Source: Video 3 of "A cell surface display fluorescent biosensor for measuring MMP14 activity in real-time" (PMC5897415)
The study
The authors build a plasmid-encoded sensor for MMP14, a membrane protease that remodels extracellular matrix, and test it in living cells. The sensor spans the plasma membrane. Its intracellular blue tag (BFP) marks all sensor, cut or uncut. Its extracellular part is designed to bind the dye MG2P only after MMP14 cuts off a blocking domain. MG2P cannot enter cells and fluoresces far-red only when bound.

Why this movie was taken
It applies the sensor to a polarized human umbilical vein endothelial cell (HUVEC) on a 2D type-I collagen matrix, migrating toward the top of the image. The cell expresses the sensor, with 10 nM MG2P added just before imaging. Left: sensor (BFP), grayscale. Middle: MG2P, grayscale. Right: overlay, sensor blue and MG2P pink. Spinning disk confocal; the printed clock runs from 0 to 70 s over about 16 frames. The scale bar length is not stated for this movie (20 µm in the related figure).

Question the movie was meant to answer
Where on a migrating endothelial cell is the MG2P signal found relative to the sensor and the direction of migration, and does this change over time?

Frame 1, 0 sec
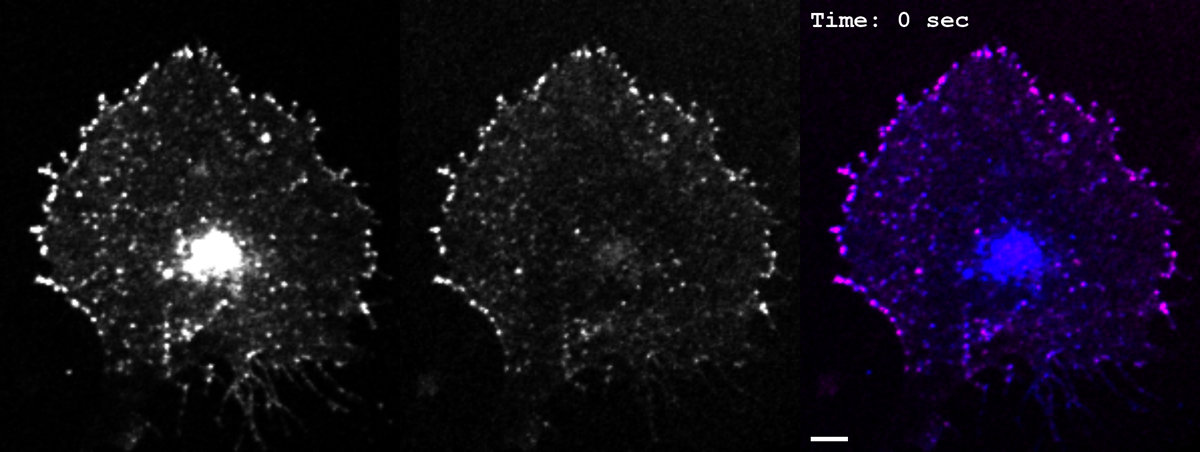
This endothelial cell is crawling over type-I collagen, a matrix that MMP14 can cut. In other work, migrating cells deliver MMP14 to the surface by exocytosis and remove it by endocytosis, so proteolysis is concentrated at particular membrane sites. The sensor reports that activity in two steps: BFP marks every copy, and MG2P lights up only copies that have lost their blocking domain and face the medium. The experiment asks where such copies lie along the front-rear axis.

The cell is already polarized, with a broad, pointed front and thin retraction fibres trailing from its rear. Its largest sensor pool sits in a compact cluster in the cell's rear half, probably Golgi and endosomes, and is almost free of MG2P. Because the dye cannot enter, this pool could be uncut or simply inaccessible. MG2P instead marks puncta along the front and lateral margins, plus scattered spots over the body, while the sensor-bearing retraction fibres are only faintly labelled.

Signal this early suggests MMP14 had cut sensor before the dye arrived, and that binding is fast. The edge puncta are also rich in BFP, so clustered or folded membrane contributes to their brightness, but their high MG2P relative to BFP suggests enrichment of cleaved sensor there.

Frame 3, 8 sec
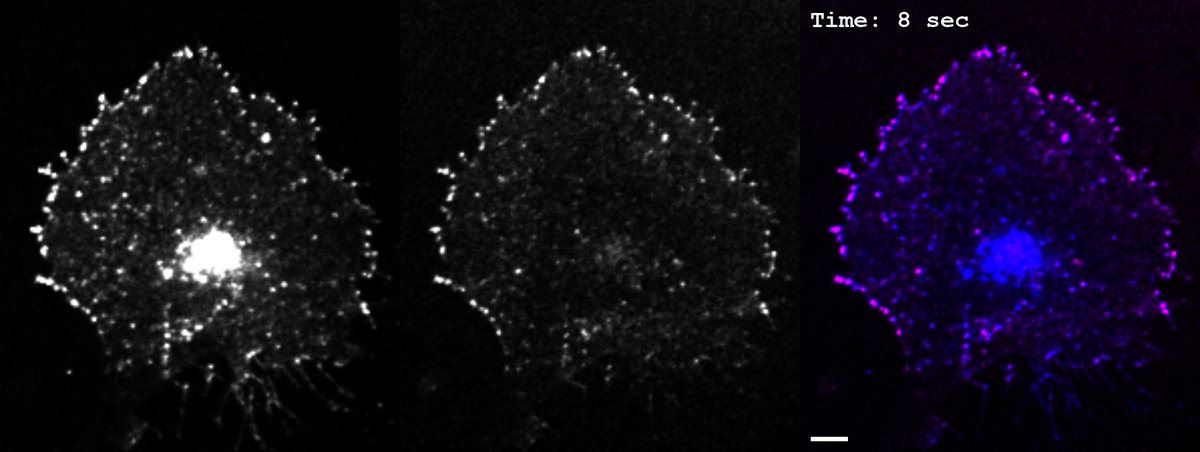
Over these 8 seconds the cell holds its polarity, and its cleaved, dye-accessible sensor stays in the same places. The same MG2P puncta persist along the front and lateral margins, as do a bright double-labelled spot just behind the front and another beside the perinuclear pool. Their persistence suggests anchored membrane sites rather than brief vesicle fusions. In another cell from the same study, edge puncta that were bleached regained almost none of either signal in six minutes, which argues against rapid renewal at such sites. The margin does not visibly advance, as expected: HUVECs in other work average about 40-50 µm per hour, or 0.1 µm in this time (PMC3118187).

MG2P does not climb at the edge as fresh dye arrives. It already falls by about a tenth, and BFP at the same puncta falls about as much. Dye binding is therefore probably near completion, and a loss shared by a tag inside the cell and a dye outside it looks like bleaching or slight defocus rather than falling MMP14 activity.

The perinuclear pool stays nearly dye-free, giving no sign of substantial uptake of labelled sensor. Fainter body puncta vary between frames, perhaps as vesicles cross the focal plane, but show no directed traffic.

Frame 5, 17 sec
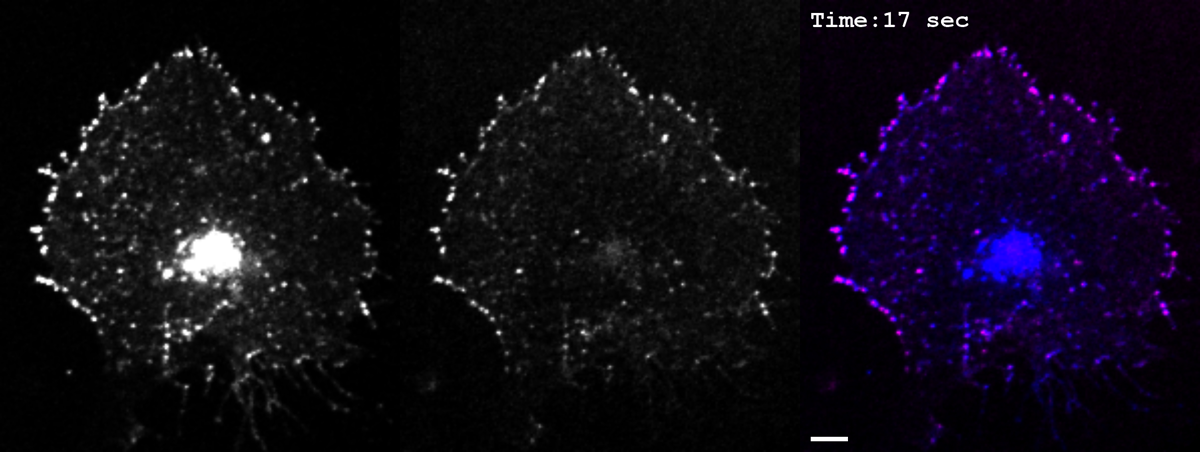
The cell keeps its cleaved sensor at the same membrane sites for another 9 seconds, with no visible advance of the front or retraction at the rear. The same MG2P puncta line the front and sides, and the bright double-labelled spot behind the front stays put, which again favours anchored sites, perhaps adhesions or clustered membrane, over passing vesicles. Both labels at the margin continue to fade together, to about three-quarters of their starting level, so the proportion of sensor that binds dye has not clearly changed there.

The retraction fibres make a useful comparison. They are surface membrane, so MG2P should reach them, yet for the same BFP they carry only about a fifth to a quarter of the dye signal seen at the front and sides. Thinness cannot explain this, because equally dim BFP puncta at the lateral margins are well labelled. Poor access is also unlikely, so the fibre sensor is probably less cleaved. The rear is not dye-free, however: a few double-labelled puncta persist near the rear margin.

The perinuclear pool does show a faint MG2P haze, but it does not build up. It may be overlying surface membrane, BFP bleed-through or a little internalized sensor.

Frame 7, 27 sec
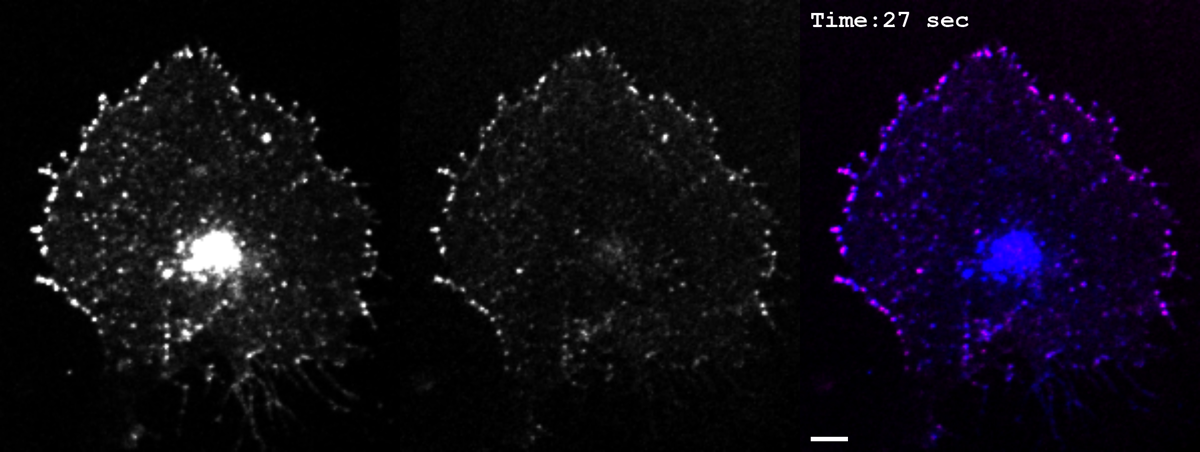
The cell holds the same polarized pattern of cleaved sensor for another 10 seconds. Neither the front nor the rear visibly moves, and no new marginal MG2P site appears. Given how little bleached edge puncta recovered in another cell of this study, turnover at these sites is probably slow rather than fast and balanced by resupply.

Many edge puncta sit on short spikes projecting from the front and sides, and these stay fixed too. The cleaved sensor may be held in small filopodia-like protrusions or at adhesions near their bases, but neither is marked here.

MG2P slips further over most of the cell, to about 30% below its starting level at the margins, whereas the spot behind the front barely changes in this interval. Margin BFP is roughly a fifth below its start and wavers between frames, as slight focus changes would cause. Bleaching plus focus change explains this more simply than lower MMP14 activity. Falling activity would not by itself dim sensor that is already cut and dye-bound. The perinuclear pool still gains no clear MG2P, so substantial uptake of labelled sensor remains undetected.

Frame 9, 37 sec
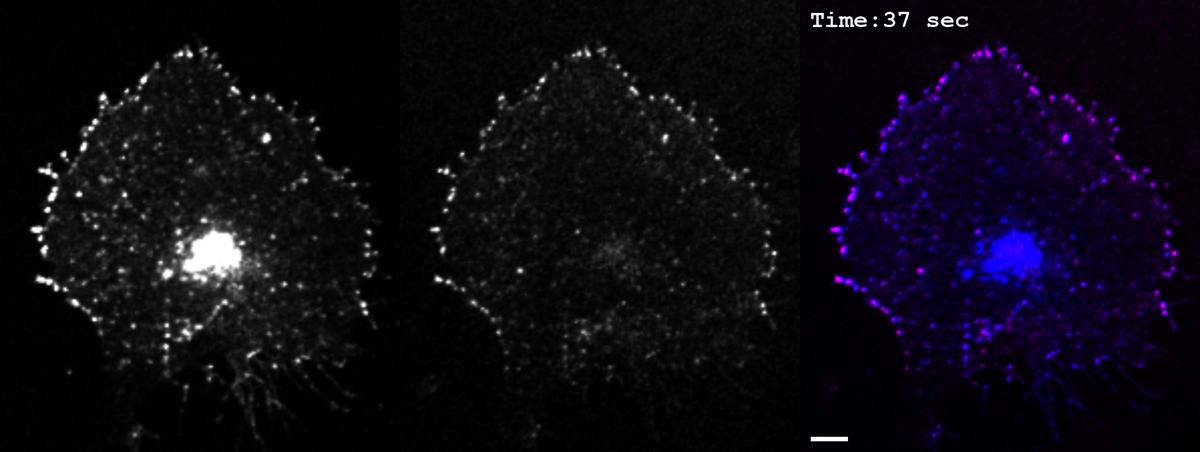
The cell keeps its cleaved sensor at the same membrane sites for another 10 seconds, again without visible advance of the front or withdrawal of the retraction fibres. MG2P weakens at many side, body and rear puncta, and BFP weakens at front, side, body and rear puncta alike while keeping its place. Even the perinuclear BFP pool, which dye barely enters, appears smaller as its edges dim. Such a broad, shared loss fits bleaching or slight defocus better than local endocytosis, which should remove particular puncta and leave their neighbours.

Over the body, the brighter puncta stay close to their positions, including the double-labelled spot beside the perinuclear pool, while many faint ones change between frames. The lasting spots are probably stable surface clusters or slow compartments, and the faint ones may be moving vesicles or noise.

Near the rear, lines of BFP puncta also persist with weaker MG2P. Dye-accessible cleaved sensor is therefore strongest along the front and sides, but not exclusive to them.

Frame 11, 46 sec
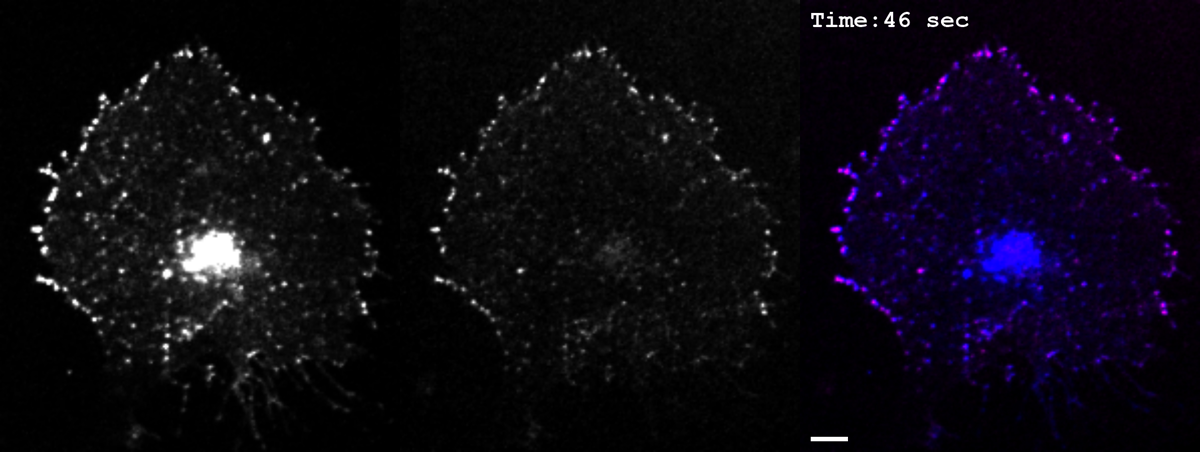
The cell again keeps its cleaved sensor where it was, with no visible movement of the front or rear and no clear new marginal MG2P site. Both labels dim by a further 10-20% at the margins, yet after 46 seconds with dye the front and side puncta still outshine the retraction fibres. This bias looks like a standing feature of the cell rather than a brief burst of proteolysis.

Two nearby structures in the cell body show that sensor amount alone does not set the signal. The spot to the side of the perinuclear pool is bright in both labels, with an MG2P-to-BFP balance like that of the margin puncta, whereas a large BFP-bright body closer to the pool has no detectable dye. The second is probably an internal compartment that dye cannot reach, though uncut surface sensor would look the same. The first holds sensor that was cut and exposed to dye. It may be a surface patch, but since the start it has crept very slightly toward the pool with both labels together, so a slow vesicle formed after dye binding is also possible.

The faint perinuclear MG2P haze does not grow, so the cell still shows no measurable build-up of internalized, dye-bound sensor there.

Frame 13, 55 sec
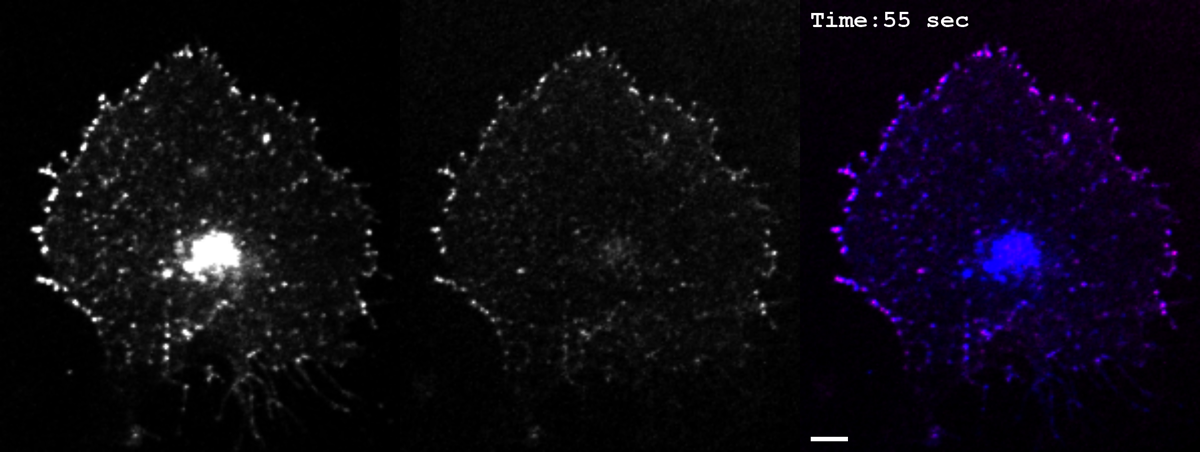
The cell still holds its polarized pattern of cleaved sensor. Over these 9 seconds the front does not visibly advance, the retraction fibres do not withdraw, and MG2P marks no clear new site. The steady fading pauses: on average MG2P and BFP at the front, side and rear puncta end the interval close to where they began, although the spot behind the front loses about a tenth of its MG2P.

The long-lived puncta also say something about how cleaved sensor is held. In other cells, freely diffusing membrane proteins typically spread over micrometres within a minute, yet these puncta stay compact. Cut sensor is therefore probably confined there. The near-absence of recovery after bleaching at edge puncta in another cell of this study supports confinement over folded membrane that refills as copies exchange. MMP14 itself can behave differently: at cancer-cell invadopodia much of it is replaced with a time constant of about 26 seconds, mainly by vesicles (PMC3325185). Because MG2P reports past cutting, the puncta could also trap sensor that MMP14 cleaved elsewhere, so they need not be the exact sites of proteolysis.

The perinuclear pool again shows no growing dye signal.

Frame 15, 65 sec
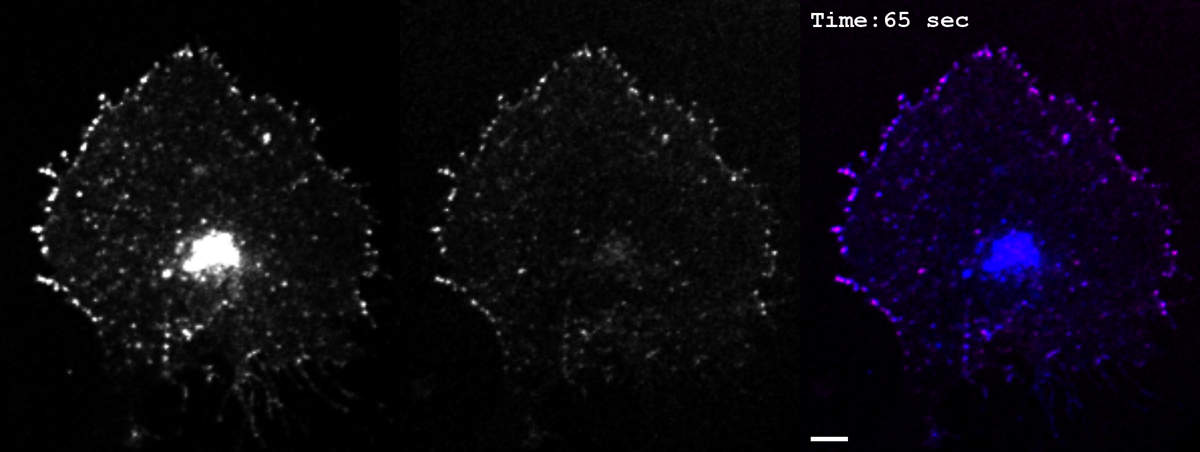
The cell still holds its cleaved sensor at the same front and side puncta, with no visible advance of the front or withdrawal of the retraction fibres. Fading resumes: MG2P and BFP at the margins each lose about a tenth and now stand near half their starting level. The balance between them has hardly changed, so the cell shows no selective loss of dye-bound sensor at the edge.

The contrast with the cell's interior is informative. Small BFP-bright bodies fringing the perinuclear pool change shape and arrangement slightly over these 10 seconds, while the core and the larger body beside it stay put. These shifts are probably Golgi or endosomal membranes remodelling or crossing the focal plane. None can be followed out to the margin, so the movie does not show delivery of sensor to the edge.

After 65 seconds, the front-and-side bias looks stable in this cell. That is too short to tell whether the sites would move forward with the front, and it does not prove that MMP14 is still cutting there.

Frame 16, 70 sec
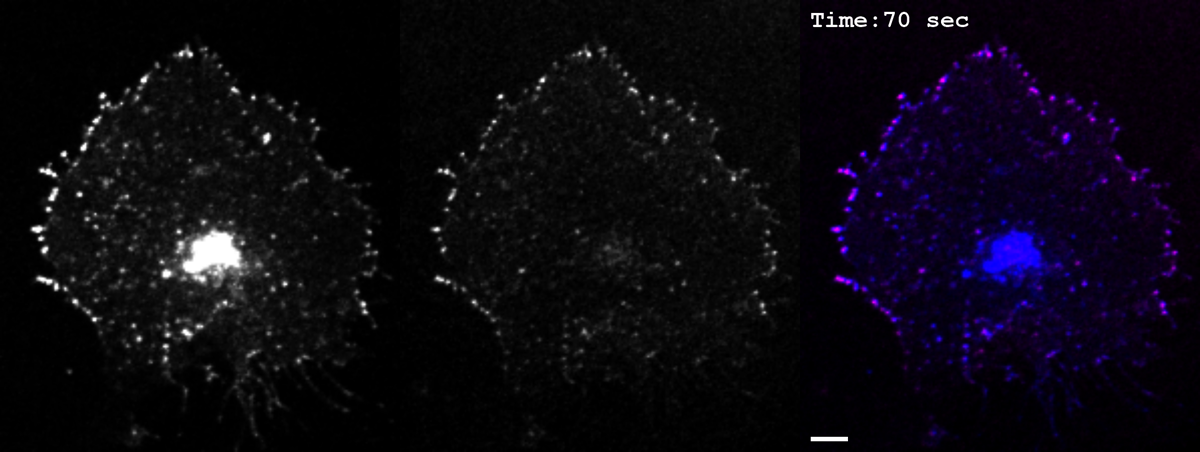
The cell ends the movie with its cleaved sensor still held along the front and sides. Over these last 5 seconds the front does not visibly advance, the retraction fibres stay extended, and the same marginal puncta carry MG2P with little further dimming. Over the whole 70 seconds, MG2P and BFP there have each lost about half their brightness, while their ratio has changed little. The double-labelled spot beside the perinuclear pool persists, now shifted inward by roughly 7% of the scale bar since the start. Small BFP-bright bodies fringing the pool again rearrange slightly, with none seen reaching the margin.

The spot behind the front has become elongated, with its MG2P slightly frontward of the middle of its BFP. It may pair a dye-accessible surface patch with a sensor-rich compartment just beneath or beside it, although its BFP is too bright for the display to show internal detail.

For this cell, then, dye-accessible cleaved sensor is biased toward the front and lateral edges, sparse on the retraction fibres, and stable in position for 70 seconds. Continued dye binding there is compatible with local MMP14 activity, but past cleavage and trapping would look the same.

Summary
This endothelial cell displays an MMP14 sensor on its surface. BFP marks every copy, and MG2P lights up only copies that are cut and were reachable from outside. At 0 s, MG2P already marks puncta along the front and sides, many on short spikes, so MMP14 had probably cut sensor before the dye arrived. The large perinuclear BFP pool, probably Golgi and endosomes, stays nearly dye-free throughout, and the trailing retraction fibres carry sensor with little dye.

From 0 to 70 s the marginal puncta keep their places, and the front tip moves by less than 1% of the scale bar. Small BFP-bright bodies around the pool rearrange slightly, but none could be followed to the edge. MG2P and BFP fade together, each losing about half its brightness at unsaturated margin puncta, while their ratio barely changes. A loss shared by an intracellular tag and an extracellular dye is most simply bleaching, perhaps with slight defocus, and not falling MMP14 activity. In another cell from the same study, bleached edge puncta recovered almost nothing in six minutes. Cut sensor thus appears anchored at lasting membrane sites with little exchange.

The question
In this cell, MG2P is brightest in puncta along the front and lateral margins, where BFP is also concentrated. Relative to BFP, front and sides are similar, about twice the body puncta and four to five times the retraction fibres. Scattered puncta lie over the body and near the rear margin. MG2P is almost absent from the perinuclear pool, which holds the most sensor. The frames at 0 and 17 s show this best, and those at 37, 55 and 70 s show the same pattern, dimmer but not relocated.

The movie answers the location question clearly for one cell, although the signal is front and lateral rather than confined to the leading tip. It answers the time question only partly. HUVECs in other work average about 40-50 µm per hour (PMC3118187), or 0.7-1 µm in 70 s, so this front was slow or paused, and we cannot see whether the sites follow an advancing edge. MG2P also reports accumulated cleavage, not current MMP14 activity, and no uncleavable sensor or MMP14 inhibition is shown.

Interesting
First, a little cut sensor may be entering the cell. The perinuclear MG2P haze fades by only about a quarter while margin puncta lose half, and a double-labelled spot beside the pool creeps inward by roughly 7% of the scale bar with both labels together. Low confidence: the haze could be BFP bleed-through, and the spot a drifting surface cluster. A surface-only quench of MG2P, a dye-free control and longer imaging would test this.

Second, many edge puncta sit on fixed short spikes. Filopodia or nearby adhesions may trap sensor, wherever it was cut. I am confident of the position, but not of the cause. Imaging with actin and paxillin markers, photobleaching single puncta in this kind of polarized cell, and comparing MMP14-inhibited cells or a constitutively dye-binding sensor would separate trapping from local cleavage.

Third, BFP puncta near the rear form lines with weaker MG2P, persisting through 70 s. They could follow membrane folds, the cell's underside on collagen fibres, or cytoskeletal tracks. The alignment is fairly clear, but its basis is a guess. Collagen reflection imaging with a membrane dye and z-stacks would distinguish these.

